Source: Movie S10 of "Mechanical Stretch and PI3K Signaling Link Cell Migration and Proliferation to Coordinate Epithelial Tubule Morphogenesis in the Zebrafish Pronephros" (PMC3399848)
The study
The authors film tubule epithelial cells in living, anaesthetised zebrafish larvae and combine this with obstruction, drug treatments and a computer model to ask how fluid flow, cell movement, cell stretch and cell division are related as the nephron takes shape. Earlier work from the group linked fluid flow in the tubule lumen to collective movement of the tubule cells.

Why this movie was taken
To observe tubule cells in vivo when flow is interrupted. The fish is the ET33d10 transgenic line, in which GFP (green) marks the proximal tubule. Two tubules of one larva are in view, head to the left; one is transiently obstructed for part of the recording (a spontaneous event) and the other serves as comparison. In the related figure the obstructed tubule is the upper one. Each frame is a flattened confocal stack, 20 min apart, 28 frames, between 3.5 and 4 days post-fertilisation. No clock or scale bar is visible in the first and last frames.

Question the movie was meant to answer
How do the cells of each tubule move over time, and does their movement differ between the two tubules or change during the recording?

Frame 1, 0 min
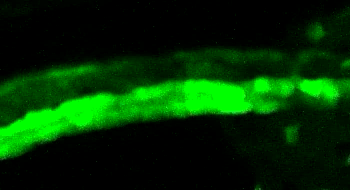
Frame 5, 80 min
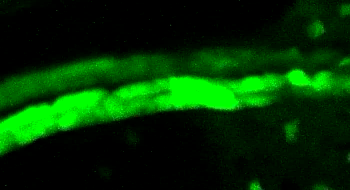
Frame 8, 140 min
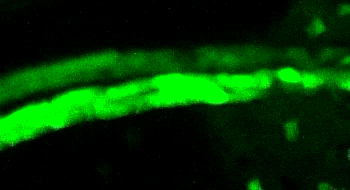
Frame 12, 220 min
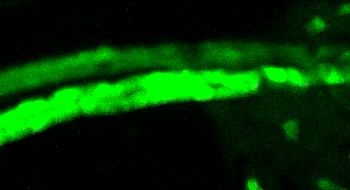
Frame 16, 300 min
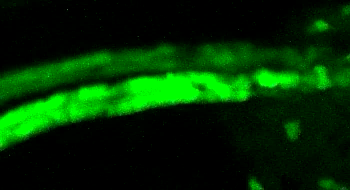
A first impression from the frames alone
The distended tubule's cells slide backward, apparently in a burst just before it empties. Seen: the upper tubule's outer margin and middle patch shift tailward while GFP-positive cells outside stay put and the lower tubule moves headward. The shift is small from 0 to 40 min and looks largest between 40 and 60 min, when the tube is still wide; that step exceeds the lower tubule's usual headward step. The slide continues more slowly after the tube narrows. Established: in earlier work these cells migrate headward dependent on flow, so loss of flow alone predicts a stop rather than a reversal. Inference: a fast step before release suggests passive displacement, either by rising pressure or by recoil of cells packed toward the head. The slower continuation after emptying suggests relaxation of spacing, so two phases with different drivers are possible.

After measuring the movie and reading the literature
Blocked kidney tubule's cells slide backward, then recover late
In one fish kidney tubule that is briefly blocked, the wall cells slide tailward for the first hour, as the authors already report; some parts move fastest just before the tube narrows, and steady headward movement returns only about two hours or more after that.

What cannot be tested comes first: flow, pressure and cell protrusions were not imaged, and the full block-and-release cycle is one event in one fish. Causes are therefore inferred.

Tubule cells normally creep toward the head when fluid flows. Here the upper tubule is swollen for the first hour and 6 of 6 landmarks in it shift tailward, against skin cells that barely move, while the lower tubule goes headward. The patch in mid-tube moves about 15 px in one hour. That the tissue really moves is well supported.

The reader's new point, a burst just before emptying, is only partly supported. The patch steps are 3.9, 4.5 and 7.4 px, and a spot near x=240 agrees. A spot near x=290 hardly moves then. The 40-60 min step is the largest in 3 of 6 boxes with one method, 2 of 3 spots with another, and 0 of 6 with a noisier third. It is local at most, and may be partly shape change. The slide before it was not small.

After narrowing, most landmarks creep tailward or stall. The tailward extreme falls at 180-220 min in 4 of 6, and 6 of 6 go headward between 240 and 320 min. A focus dip makes the turn approximate.

The reversal is in the paper: Figure 4I,J shows this tubule at 0 and 1 h with opposite arrows, and the text explains it as crowded cells re-spacing when flow is lost. So the reader's premise, that loss of flow predicts only a stop, does not hold in the authors' model. The time course is not plotted in what I read; Figures S3, S4 and S8 do not show it.

I re-ran the published model. Sudden loss of the cue gives near-maximal reversal at once; gradual loss gives a build-up in 5 of 5 cells. So the build-up, also seen in S11 in 9 of 9 boxes of one tubule, needs no second driver if flow fades. The abrupt stop in S11 and the local step here are not explained by it. Elastic pressure is less likely: 4 of 6 landmarks show no rebound, but two go headward and the margin dips briefly. Irreversible slip stays open. S12 reverses with no stated obstruction, so swelling may not be required.

What remains is a modest question of timing: does tissue movement lag flow? Imaging flow and cells every 1-2 min during controlled block and release would answer it.

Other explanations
1) Pressure displacement, about 20% as a notable contributor. For: fastest patch step while the tube is wide. Elastic form predicts a headward rebound at emptying. Against it: 4 of 6 landmarks moved +0.8 to +3.8 from 80 to 160 min. For it: two went headward, -2.4 and -17.7 (the latter looks like lost tracking), and the margin end dipped about 6 px at 120 min and came back by 140. So rebound is not shown, but not cleanly excluded. Irreversible slip is not excluded.
2) Projection or shape change, about 45% for the excess at 40-60 min, under 10% for the whole slide. For: x=290 spot still; threshold dependence; 0 of 6 in 1-D tracking; patch brightens and rounds up. Against: patch and x=240 spot agree by centroid.
3) Stage drift: excluded to 220 min; skin is stable and the tubules move oppositely.
4) Active tailward crawling, about 10%: untested.
5) Gradual onset of the block: part of the best explanation; the onset is not in the recording.

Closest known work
Nearest: PMC3399848, the source (opened in passages): same movie, same reversal, same explanation. Left over: the frame-by-frame time course (build-up, late recovery).
PMC4092191 (opened in passages): repair after laser injury; migration fastest at the start and slowing over hours, obstructive dilatation that later resolves. Same tissue; movement follows injury, and no backward slide under a block found in the passages.
PMC5069491 (opened in passages): caudal pull by the distal tubule before flow, reversed rostrally once flow starts. Same idea of opposing tensions; earlier stage, no obstruction.
PMC2613420: tried, not available, so the earlier flow-migration work was not checked.
Searches in checks showed no other paper with the speed profile of such a reversal; they match titles and abstracts only.

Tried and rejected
Uniform burst along the tube: rejected. My earlier argument that build-up contradicts the authors' model: dropped, since a fading cue in that model gives it. My earlier 'no rebound' and 'about 2.5 h' were too firm and are narrowed. First 1-D tracking hit its 8 px limit at 40-60 min. Template tracking of the Fig 4I cell failed at 0-20 min (IQR 16). S9 single cells were noisy in pixels: cell 8 was flat, not decaying. S11 tube width is not interpretable because signal fades. S11 box at x=380 slowed in frames 6-13 (7.4 to 5.8) while 8 of 9 sped up further. S12 skin correction is approximate.

